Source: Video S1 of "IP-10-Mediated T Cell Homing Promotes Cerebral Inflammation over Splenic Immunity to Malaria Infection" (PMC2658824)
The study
The authors infect C57BL/6 mice with Plasmodium berghei ANKA, block IP-10 with neutralising antibodies or use IP-10 knockout mice, and examine disease, white blood cells in brain vessels, and immune responses in the spleen.

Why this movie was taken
It is the naïve (uninfected) control for intravital microscopy of brain surface vessels; companion movies show infected mice given isotype control or anti-IP-10 antibody. It shows one cerebral (pial) postcapillary venule in a living, anaesthetised C57BL/6 mouse, viewed through an opening in the skull with a 40x water immersion objective. Single greyscale panel. Injected rhodamine 6G labels circulating leukocytes, which appear bright (it can also label parasitised red cells, but this mouse is uninfected). The printed clock runs from 11:07:52 to 11:08:03, about 11 s over 273 frames. No scale bar; venules studied were 25–50 µm in diameter.

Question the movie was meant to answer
How do labelled cells behave in a pial venule of an uninfected mouse, and do any roll along or adhere to the vessel wall?

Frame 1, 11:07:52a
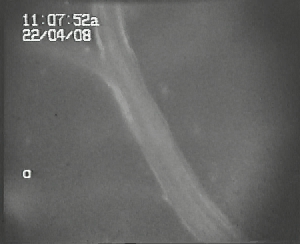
A pial venule drains blood from the surface of the cortex, and here a fainter side branch meets the main trunk; because venules converge, blood probably flows from this junction down the single trunk, though a still cannot show direction. Its wall is a thin endothelium sealed by tight junctions. Postcapillary venules are where leukocytes usually leave the stream in other inflamed tissues: selectins or VCAM-1 on activated endothelium slow them into rolling, then chemokines such as IP-10, acting through CXCR3 on T cells, help switch on integrins for firm arrest. Resting brain endothelium shows little of these molecules; in mice with this parasite, brain VCAM-1 and P-selectin about double and ICAM-1 rises nearly tenfold [PMC3118350]. This uninfected mouse sets the baseline against which infection and IP-10 blockade are judged.

At this moment the vessel looks quiescent. The lumen carries a diffuse rhodamine 6G haze with faint lengthwise streaks, as expected if labelled cells pass too fast to be resolved, and no distinct round leukocyte sits on the wall. The brighter stretches along the wall near the junction are too long and continuous to be single adherent leukocytes. They may be streaks of labelled material blurred by flow, or dye taken up by the wall, which a still cannot separate. The few dim spots outside the vessel may be labelled meningeal cells. Rolling can only be judged from later frames.

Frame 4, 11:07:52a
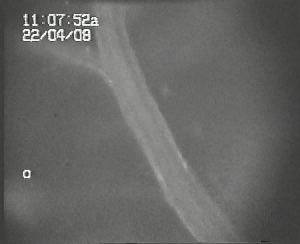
Blood is streaming quickly through this venule, and the labelled material beside its wall is being carried along rather than held. The bright stretch just below the junction is replaced by bright segments progressively farther down the same wall, and a similar succession passes down the opposite wall. The dim spots outside the vessel stay put, so this is flow, not tissue movement. This supports drainage from the junction into the trunk and shows that those wall-side stretches are moving material rather than dye held in the endothelium.

If these are the same features, each advances about one vessel width per video frame (about 40 ms), or roughly 1 mm/s. Leukocytes rolling on selectins in other venules usually move at tens of µm/s, so this is probably free flow near the wall. The streaks could be motion-blurred leukocytes, labelled platelets, or dye-rich plasma in the red-cell-poor layer. The side branch now brightens along the wall it shares with the trunk, consistent with laminar inflow keeping to that side. No cell has clearly arrested.

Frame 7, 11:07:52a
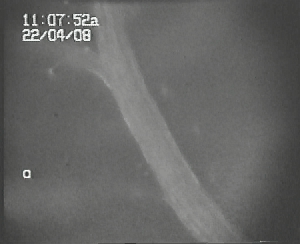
Blood keeps the venule wall swept clear: a packet of labelled material reaches the junction, passes down the trunk along the side-branch wall, and is gone within about three video frames, while a shorter one is already appearing at the junction. Matching these packets suggests one to two vessel widths per frame, or roughly 0.6–2.5 mm/s, a range that overlaps the earlier estimate of about 1 mm/s because streaks are hard to match between frames. Even the low end is far faster than selectin-supported rolling in other mouse venules, about 33–61 µm/s [PMC3102115; PMC3919751]. The packets recur at the wall the two vessels share, which suggests the side branch delivers cells or dye in bursts that laminar flow keeps to that side.

Beside the side branch, a small spot brightens over a few frames and barely shifts, apparently joined to the branch by a faint curved line. It may be a labelled leukocyte moving slowly in a narrow capillary tributary, or a cell coming into focus. It lies outside the trunk, so it is not evidence of adhesion there. No cell arrests on the trunk wall.

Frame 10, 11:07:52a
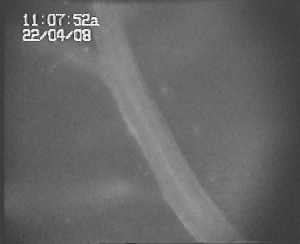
Labelled material is also being delivered by smaller vessels around the trunk. A blurred patch advances along a hazy band beside the lower trunk, moving steadily toward it by roughly half a trunk width per frame, about 0.3–0.6 mm/s. The band is probably an out-of-focus vessel below the focal plane, and the patch a labelled leukocyte or a cluster of cells. Whether this vessel joins the trunk cannot be seen.

The spot beside the side branch now stretches into the curved line leading to that branch, then fades. This favours a leukocyte deforming through a narrow capillary before being released into faster flow, and argues against a fixed cell.

In the trunk, streaks along the side-branch wall and nearer the centre keep changing position between frames. The central ones may travel faster, as laminar flow predicts, but matching is uncertain. No cell is seen held on the trunk wall.

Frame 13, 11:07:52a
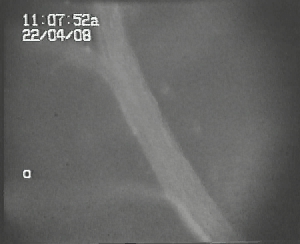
The hazy band is a tributary that drains into the trunk, settling the open question from my last note. Its labelled patch reaches the trunk wall, turns downstream in the next frame as a bright, compact streak, then slides farther along the same wall and out of view. The patch sharpens as it enters, so the tributary probably rises from deeper tissue into the focal plane.

The streak covers roughly one trunk width per frame, about 0.6–1.3 mm/s, without pausing. It hugs the wall because laminar flow keeps incoming blood on its own side, so wall contact here need not mean selectin tethering. Its length exceeds a single leukocyte, so it is probably a motion-blurred cell or a small group in single file.

Higher on this wall, a faint small spot recurs at about the same place; it could be a held cell or a fixed wall feature, and needs longer tracking.

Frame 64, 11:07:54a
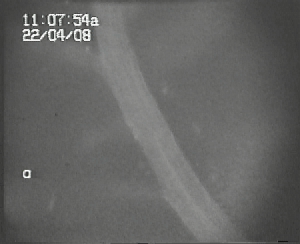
A small labelled body moves slowly along the venule wall opposite the side branch, the first candidate for rolling. At 11:07:53 it creeps downstream for about 0.5 s at 0.04 trunk widths per frame, about 25–45 µm/s, while streaks beside it pass many times faster. P-selectin-dependent rolling in mouse cremaster venules averages about 33 µm/s [PMC3102115], and occasional rolling occurs in healthy pial venules too [PMC3610295]. The body is small and fades after less than half a trunk width, so a leukocyte or platelet on a weak tether is likely, not proven.

The capillaries feeding this venule also carry cells slowly enough to follow. At least three slender, comma-shaped bodies pass through the tissue on the tributary side, two of them along one curved path at about 0.1 trunk widths per frame, roughly 0.06–0.14 mm/s. The first slows almost to a halt before disappearing. They are probably leukocytes squeezed lengthwise in capillaries, where a pause usually reflects tight fit rather than adhesion.

The lower tributary's bright packet has cleared, with only weak patches following. The faint spot on the trunk wall returns and holds for about 0.3 s. It lies near where another hazy tributary appears to enter, so a branch opening or wall feature seems likelier than an adherent leukocyte.

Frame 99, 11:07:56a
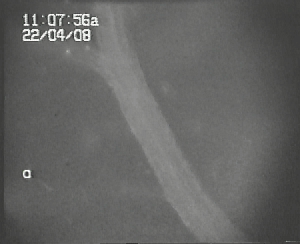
The two vessels that join to form this venule both deliver labelled cells, and the trunk clears most of them within a fraction of a second. A long streak leaves the side branch and passes downstream, slightly inside the wall, within about two frames, and a later one comes down the larger upstream limb. By 11:07:56 neither remains, so no accumulation is building up.

The wall spot I have been tracking is visible, mostly faintly, from about 11:07:55 and brightens for roughly 0.2 s as material passes. A second spot just downstream appears with it, creeps along the wall at about 20–45 µm/s for 0.16 s, speeding up at the end, and is gone. That speed fits a brief tether more than free flow, but the track is too short to call rolling. The first spot keeps to one place, which favours a branch opening or uneven endothelium that lights up as material passes; a held cell remains possible.

The capillary bed is again the slow compartment. One slender cell advances at about 0.1 trunk widths per frame, roughly 0.1 mm/s, and a bright spot stays beside the side branch for about 0.16 s, near the earlier deforming cell's path. It is probably another leukocyte delayed in a narrow tributary. No sustained rolling or firm arrest is seen in the trunk.

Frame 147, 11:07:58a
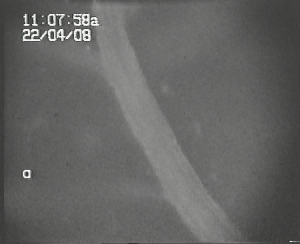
The side branch pours its brightest bursts so far into this venule, and the trunk still clears them. Just after 11:07:57 a long streak appears in the side branch, rounds the junction, and follows the shared wall to leave view within about six frames, advancing about one trunk width per frame, or 0.7–1.4 mm/s. A second burst follows the same wall less than half a second later at about 1.4 widths per frame. Both speeds fit free flow, and both streaks lengthen downstream, as expected if near-wall shear carries cells or platelets farther from the wall ahead of the rest. After the first burst, a small spot stays on the mid-trunk wall for about 0.2 s and another shows at the lower tributary's mouth for a few frames, too briefly to count as adhesion.

In the tissue well away from the trunk, a compact cell stays put for about 0.8 s, far longer than any stop at the trunk wall so far, then elongates and moves off along a curved path. It is probably a leukocyte lodged in a capillary until it deformed enough to pass. The spot beside the side branch has cleared, while its fainter neighbour in the fork persists and is probably a fixed perivascular cell. No sustained rolling or arrest is seen in the trunk.

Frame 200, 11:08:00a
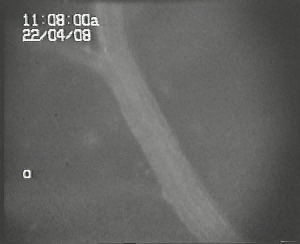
Labelled cells now linger at several points on this venule's wall, though none seen leaving their hold stays beyond about a second. At the lower tributary's mouth a compact spot keeps its position for about 0.95 s, from 11:07:59, then stretches downstream and is gone. It is probably a leukocyte or platelet caught at the edge of the opening by slow flow, a tight fit or a weak tether; the movie cannot separate these. Overlapping it, the midway wall site holds a fainter spot for about 0.8 s, and another spot lower in the trunk, seen over the lumen, stays for about 0.4 s.

Earlier, at 11:07:58, a brighter body enters along the wall of the upstream limb, creeps about a quarter of a trunk width in roughly 0.5 s (about 10–30 µm/s), then is released and streams along that wall into the junction. This is the clearest rolling-like movement so far, though it starts at the edge of view. Leukocyte adhesion is commonly scored only after 30 s [PMC3118350], so these are transient tethers rather than firm arrest.

Meanwhile, a bright burst travels from the side branch around the junction and through the trunk within about three frames. In the tissue beyond the lower tributary, a slender cell slows and stays nearly still for about 0.3 s, probably squeezed in a capillary.

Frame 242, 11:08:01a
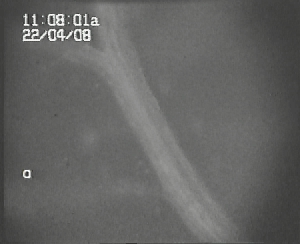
Laminar flow keeps sorting labelled material into lanes in the trunk and sweeping it away, with only momentary stops at the walls. One packet in the side-branch half of the trunk advances about one trunk width per frame, roughly 0.6–1.3 mm/s. Another passes along the fork-side edge of the side branch and enters the trunk nearer mid-lumen than the outer edge does. This is what laminar inflow predicts, each stream keeping its place across the vessel, and these speeds are well above typical rolling. In the upstream limb, a bright spot stops at the far wall for about 0.12 s at 11:08:00, then slips downstream. That is too brief to score as adhesion.

The lower tributary then carries a slender patch toward its mouth, where the signal weakens over about 0.25 s and fades. No spot remains at the earlier pause site, so that opening does not reliably trap cells. A small body also creeps toward the trunk through the tissue and, at 11:08:01, a thin line from it reaches the trunk wall close to where the midway wall spots have recurred. This supports a small capillary or venule opening at that site, so cells lighting up there may be held at a branch mouth. No sustained rolling or arrest is seen.

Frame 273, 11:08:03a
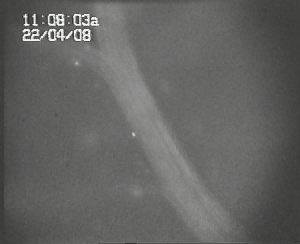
A labelled cell or fragment now stays at this venule's trunk wall, the most convincing candidate for adhesion so far. A compact bright spot appears at about 11:08:02 on the side-branch side, midway to the lower tributary, and holds its position for about 1.1 s, until recording ends. It shifts slightly back and forth, as the spot held at the tributary's mouth did, but its net downstream slip is only about 1 µm, while streaks sweep past just inside the wall. It is therefore retained rather than rolling. It spans less than a tenth of the trunk width, roughly 2–4 µm, well below the 7–12 µm counted as leukocytes in rhodamine 6G studies of pial vessels [PMC3610295]. A platelet, or a leukocyte only partly in focus, is plausible. It sits on the lumen edge where a small vessel appeared to join, so a cell held in that opening is possible. The short window cannot establish firm arrest.

Elsewhere, the lower tributary releases another stream along the wall, and a hazy body in the tissue pauses for about 0.2 s, then clears. A new spot by the side branch lies near the earlier capillary path. One persistent spot among many passing packets still fits a largely non-adhesive endothelium.

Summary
This pial venule collects blood from a larger upstream limb, a side branch and at least one lower tributary, and carries it downstream in laminar lanes. From 11:07:52, rhodamine 6G-labelled packets crossed the trunk at roughly 0.5–2.5 mm/s, estimated from the 25–50 µm diameter range and uncertain where streaks were hard to match. Input was intermittent: the lower tributary released a packet onto the trunk wall in the first second, and the side branch sent bright bursts at 11:07:57, 11:07:59 and 11:08:01. None built up on the wall. Resting brain endothelium is known to display few selectins and little VCAM-1, which probably explains this, though the movie does not show molecules.

The surrounding capillaries were slower. Slender cells, probably leukocytes squeezed lengthwise, travelled at about 0.1 mm/s, and one lodged for about 0.8 s at 11:07:57 before moving on. On the venule wall a few labelled bodies were slowed or held briefly: creeping ones at 11:07:53, 11:07:55 and 11:07:58, one at the lower tributary's mouth for about 0.95 s from 11:07:59, and a compact spot held for the last 1.1 s.

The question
Labelled cells mostly stream past without engaging the wall, but not all do. Two small bodies crept along the wall for about half a second at 10–45 µm/s, one opposite the side branch (11:07:53) and one in the upstream limb (11:07:58). That overlaps P-selectin rolling elsewhere, about 33 µm/s [PMC3102115], so occasional brief rolling is likely. It would be normal: healthy mouse pial venules showed about eight rolling leukocytes per 100 µm per minute and no other leukocyte interactions [PMC3610295]. Holds lasted about 0.4–1.1 s; all but the last ended in view.

The movie answers partly. It clearly shows sparse wall interaction, with no accumulation. It cannot establish or exclude firm adhesion, because 11 s is shorter than the usual 30 s criterion [PMC3118350] and the last spot is still held when recording ends. Small spots of 2–4 µm may be platelets. In the companion isotype-control movie, many cells line the infected venule's wall throughout, a contrast this vessel lacks. One vessel of an uninfected mouse says nothing by itself about IP-10.

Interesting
1. Successive cells use one tissue path at different speeds. At least five cross the same stretch in about 0.8 to 1.4 s, and the cell lodged at 11:07:57 sat where this path meets a second one, then left along the second. Cell size, stiffness or changing capillary flow could set the speed. The shared path is fairly certain, the cause is not. Test with a plasma tracer, leukocyte-subset labels and red-cell velocity.

2. One short stretch of wall, about a quarter of a trunk width long, lit up at 11:07:54, 11:07:55, 11:07:59 and finally at 11:08:02. A small vessel appeared to reach the wall there at 11:08:01. This may be a branch mouth where cells pause, which weakens the case for trunk adhesion. Moderate confidence. Test with depth-resolved imaging, longer tracking and selectin or VCAM-1 blockade.

3. Side-branch bursts keep to their own side. Converging flow may therefore expose one side of the endothelium to more cells, so infection-induced adhesion might begin there. The lanes are likely, the consequence is a guess. Test by mapping adhesion sites against inflow in infected mice.

